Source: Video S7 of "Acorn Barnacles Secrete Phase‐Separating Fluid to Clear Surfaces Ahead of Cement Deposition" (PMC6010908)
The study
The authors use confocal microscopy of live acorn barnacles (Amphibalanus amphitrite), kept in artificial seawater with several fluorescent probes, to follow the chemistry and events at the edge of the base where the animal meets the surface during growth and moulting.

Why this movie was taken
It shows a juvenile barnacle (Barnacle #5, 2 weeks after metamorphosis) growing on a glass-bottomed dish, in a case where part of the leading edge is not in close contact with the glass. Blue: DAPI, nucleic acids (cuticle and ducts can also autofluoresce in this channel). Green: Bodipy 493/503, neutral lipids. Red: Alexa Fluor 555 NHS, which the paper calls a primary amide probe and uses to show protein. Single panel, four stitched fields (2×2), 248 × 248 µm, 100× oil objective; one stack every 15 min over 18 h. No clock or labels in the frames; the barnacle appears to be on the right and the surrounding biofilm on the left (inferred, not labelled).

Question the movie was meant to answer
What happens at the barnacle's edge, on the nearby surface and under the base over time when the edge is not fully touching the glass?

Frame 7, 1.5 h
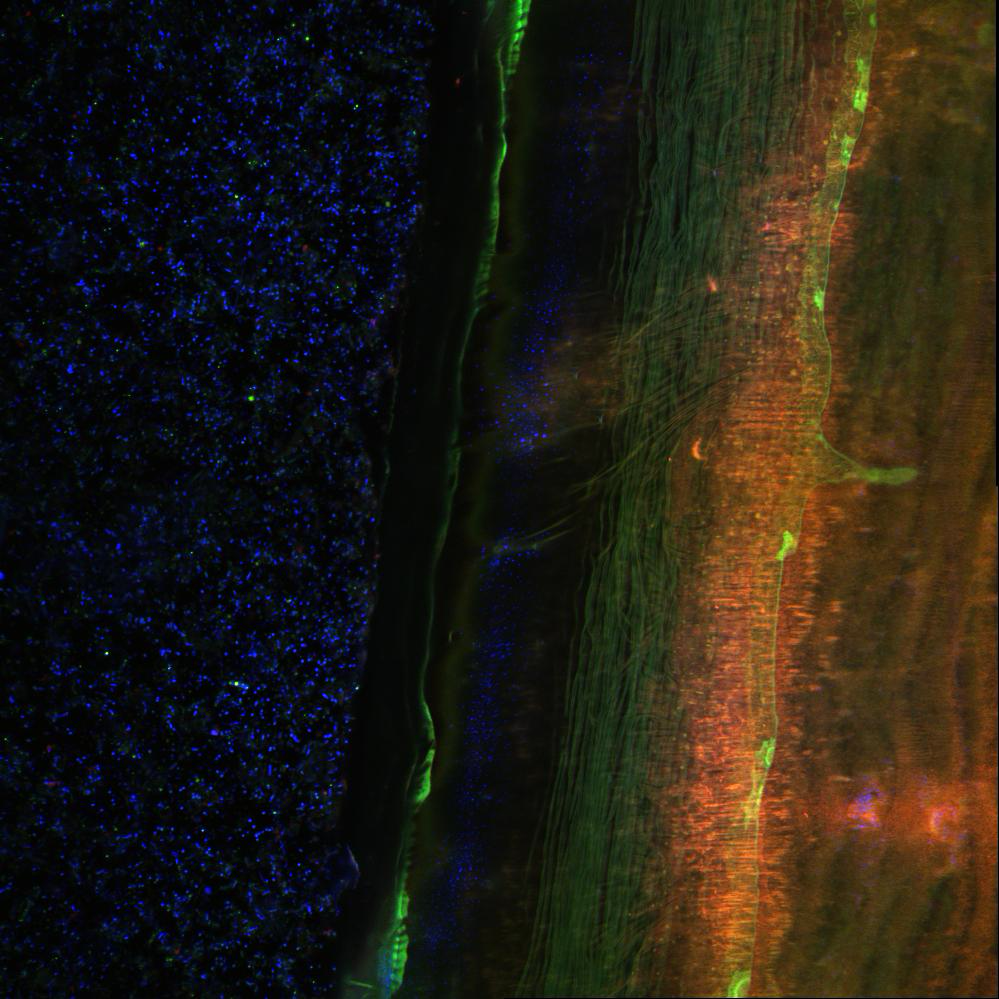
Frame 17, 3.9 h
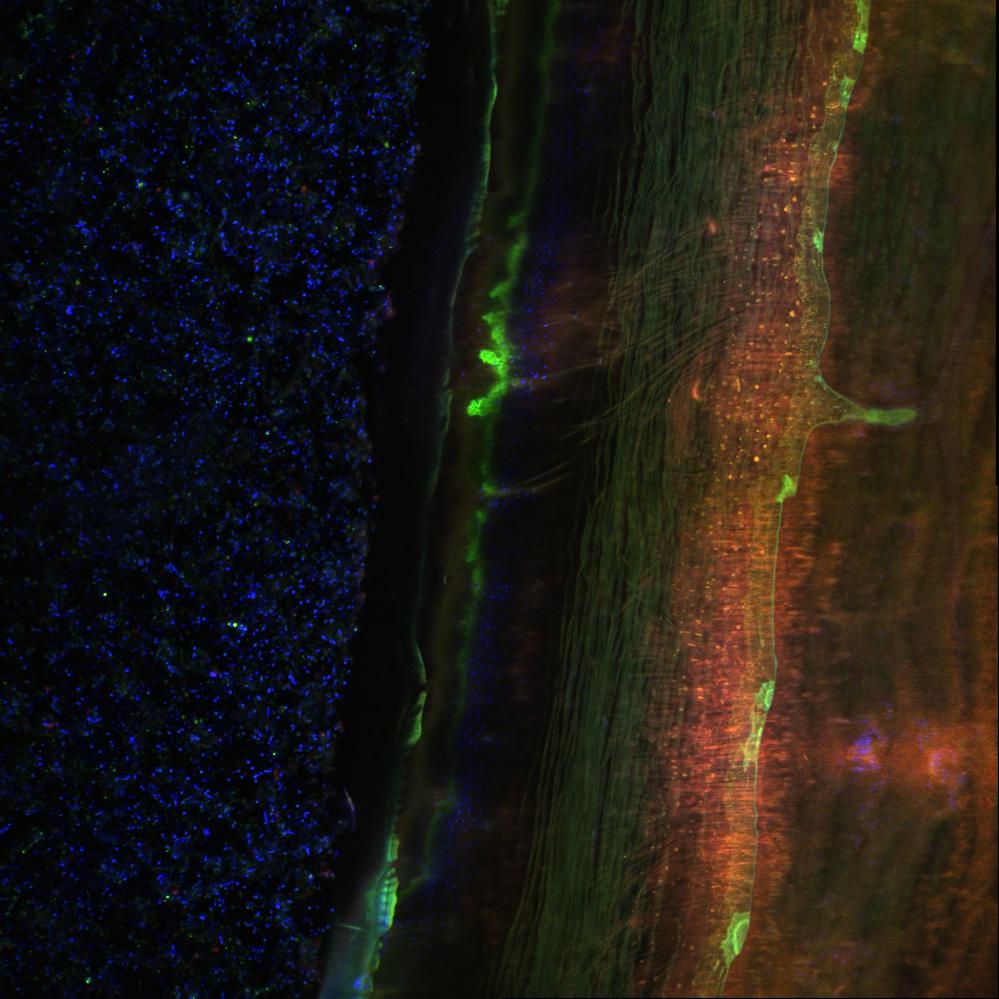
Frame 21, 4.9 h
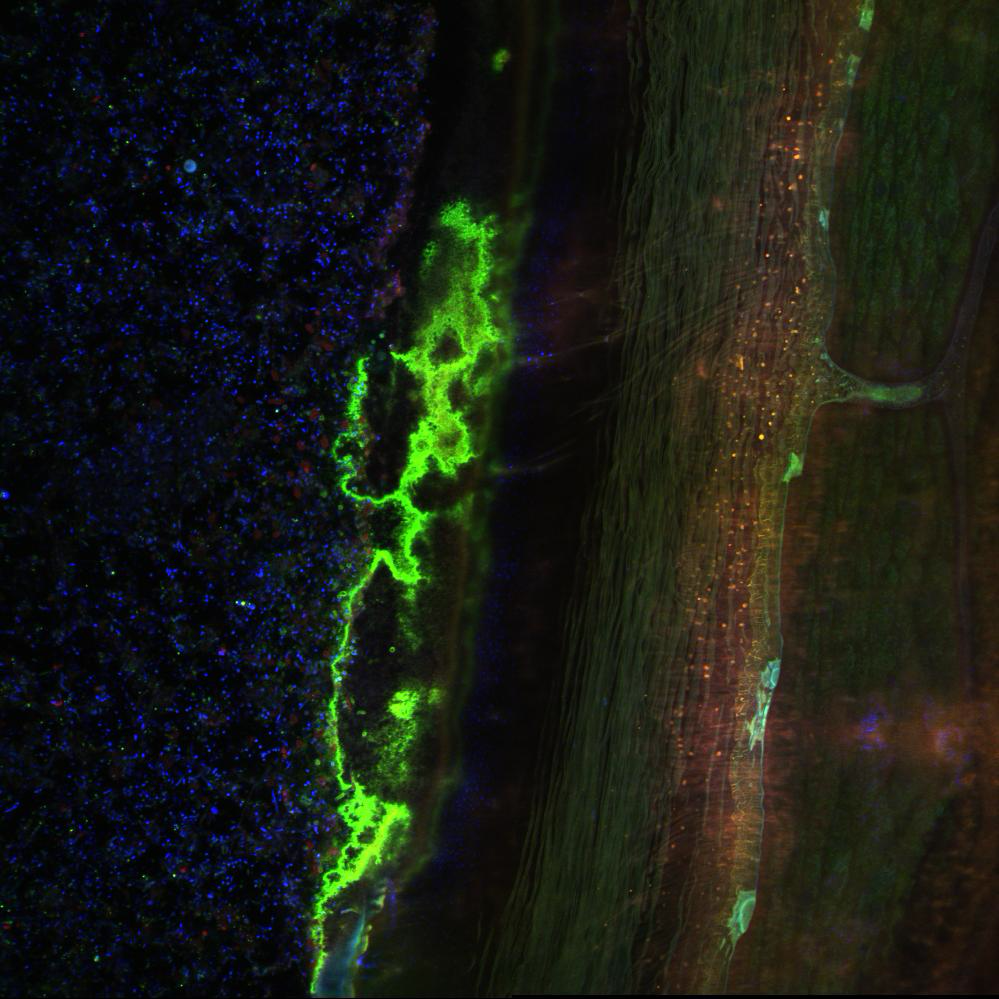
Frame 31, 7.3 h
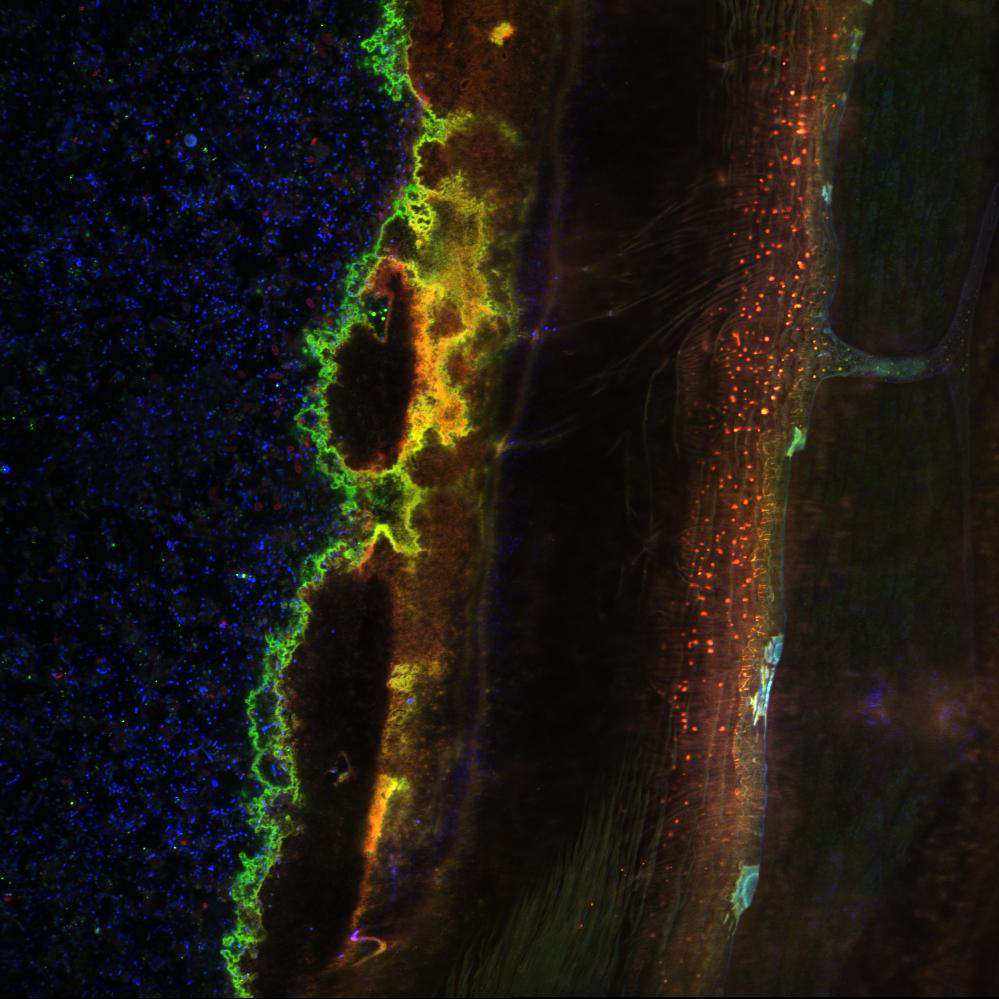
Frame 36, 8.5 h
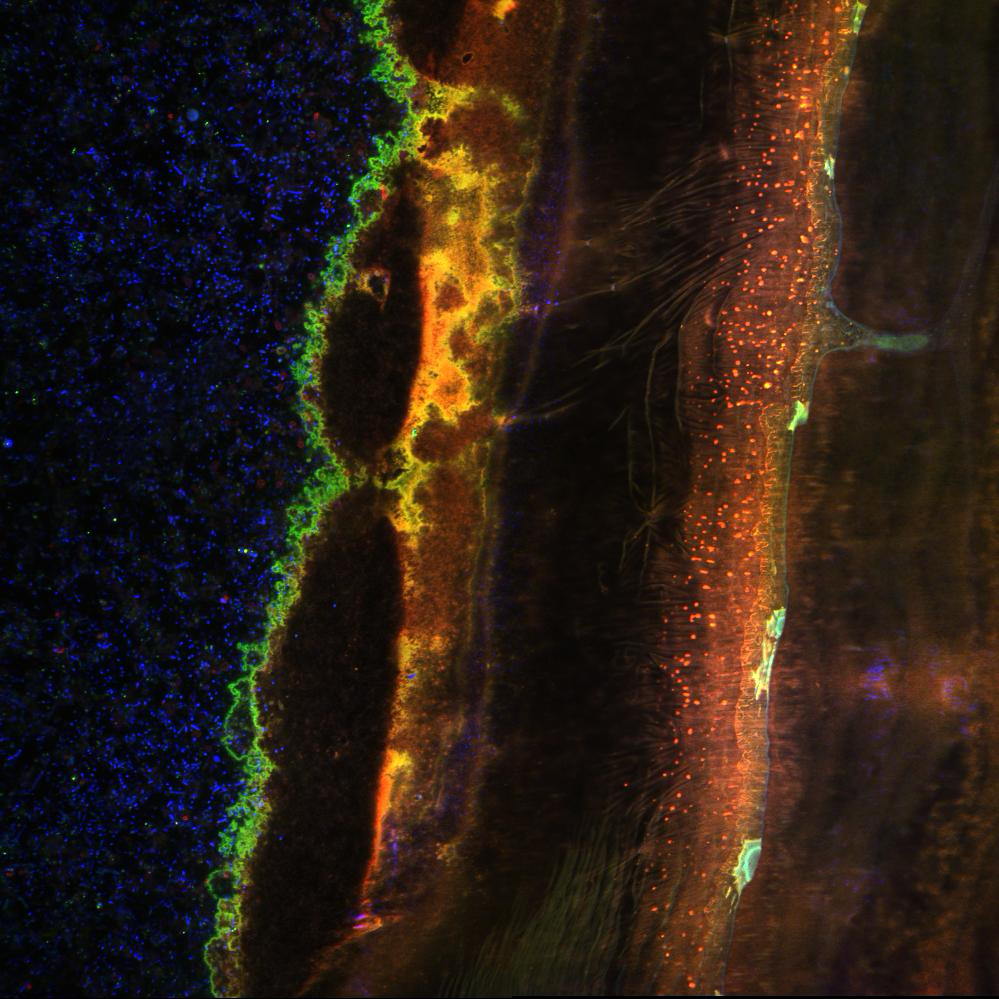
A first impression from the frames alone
Lipid release begins where a fine radial line meets the edge, and both such junctions later become protein-rich nodes. Seen: the first Bodipy patch (1.9-2.9 h) forms at the outer end of a thin radial line carrying DAPI-positive dots. By about 3.9 h a smaller Bodipy patch lies at the outer end of a second, similar line. After the surge both lines stay in place, and the second ends in a compact NHS-positive node that lasts to 18 h. The notes treat the source as unresolved and do not mention these lines. Inference: release may be focused at fixed ports or capillary ducts rather than oozing evenly from the edge epidermis. Alternatively, the lines are cuticle folds or tears that channel fluid already present. Capillary ducts are known at the base of this species (cited in the notes), but their role in this release is not shown here. With only two lines, coincidence is possible.

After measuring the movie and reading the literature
Barnacle lipid pools near one cuticle crease
In one juvenile barnacle, the brightest early pool of edge lipid sat against one of two strong fine radial lines, but lipid appeared at the same time at a distant site without a strong line and reached the second line after its neighbours, so lipid release was not shown to begin at the lines.

When part of a growing barnacle's edge lifts off the glass, the animal releases a lipid-rich fluid that clears the surface, and protein then fills the gap. The first reader proposed that this lipid starts at the outer ends of two fine radial lines under the base, and that both ends later become protein nodes. The evidence is one animal and two strong lines, and only one of the two fits each half of the claim.

The tests that would settle cause, a z-stack for a lumen and fast imaging of flow, cannot be run on this movie. The timing test can, and it goes against the claim for one line.

The lines are real. After correction of a large image drift two radial ridges stand out, about 27 µm apart, and both are visible in the first frame.

The upper line sits at the strongest early lipid: at 1.9 h the rise peaks within about 2 px of it. The pool lies mainly on one side, in front of a hazy bright area of base, and the line is its lower limit for several frames. In the same frame lipid also appears more than 70 µm away, at the top of the field, where there is no strong line. A weak ridge is close to that peak too, which favours the first reader, but ridges were scored after lipid had arrived.

At the lower line, lipid brightens 6-14 µm below the line two to three frames before the line end, which is the local maximum only by frame 17. A later release begins at the bottom of the field away from both lines.

Blue dots appear along the whole edge between frames 5 and 7, with only a handful on the lines. I infer that they are microbes in the gap; this was not tested.

The protein node is clear at the lower line and lasts to 18 h, but this line was already bright in that channel before lipid came. At the upper line contrast is weak.

Other movies show radial folds around ecdysis, and in the two inspected closely, both of one animal, lipid builds up in a row along the edge. None has a lifted edge.

The source paper describes folds, tears, lipid accumulation and protein filling, and its Fig 4f shows this experiment in section, without these lines. Capillary ducts are reported at about 10 µm; the lines look thinner by eye.

I favour creases that shape where a broadly released fluid pools. This is inference, and a port at the upper line remains possible.

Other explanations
1. Focused release through ports or capillary ducts at line ends, about 12%. For: the frame-9 maximum at L1 and the weak ridges near the two other early peaks. Against: late arrival at L2, the later release at the bottom away from both lines, no flow seen along a line. Reported capillary ducts are about 10 µm wide; the lines look only a few pixels wide by eye, not measured. The paper says the circumferential ducts' inner shape precludes transport of protein fibrils or granules, which does not test lipid.
2. Tears in the old cuticle that channel fluid, about 10%. For: torn cuticle is labelled in Fig 2m. Against: no widening opening seen here.
3. Chance alignment of uneven release with L1, about 8%. Two strong lines, one success and one failure.
4. Focus: lipid above the imaged plane would be missed, so the apparent order may reflect where the base is nearest the glass, about 5% as the sole cause; it may also contribute to the favoured reading.

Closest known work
PMC6010908 (opened, source; nearest): same secretion, accumulation at the edge, dispersal from a lifted edge and protein filling, with cuticular folds and tears. What is left is small: in one animal the first bright pool abuts one radial line and a protein node forms on another.
PMC6287898 (opened as passages): capillary ducts of about 10 µm end radially at the substrate interface in this species; anatomy, no lipid release imaged in the passages read.
PMC4619306 (opened as passages): ducts at the interface are thought to deliver cement precursors, and delivery is not fully understood; no release imaging in the passages read.
PMC6969031 and PMC8639568 (search lists only, not opened): cyprid lipid or cement. The Burden papers cited by the source were not found in the searches and not read.

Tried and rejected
Both junctions as first-release sites: rejected by two onset maps with different windows. DAPI dots as part of a duct: not supported, few lie on the lines; their spot size is somewhat broader than in the biofilm (autocorrelation at 2 px 0.63 against 0.55), so identity as trapped bacteria is only inferred. L1 as an equal protein node: weak contrast only. Repetition in S1 and S3: no preferred fold seen by eye, no counts made. Uncorrected coordinates: rejected because of drift. Not run: line width, a lumen test, ridge scoring on pre-lipid frames only, and a formal association test, for which two strong lines are too few. Searches found no report of lipid release at radial lines.

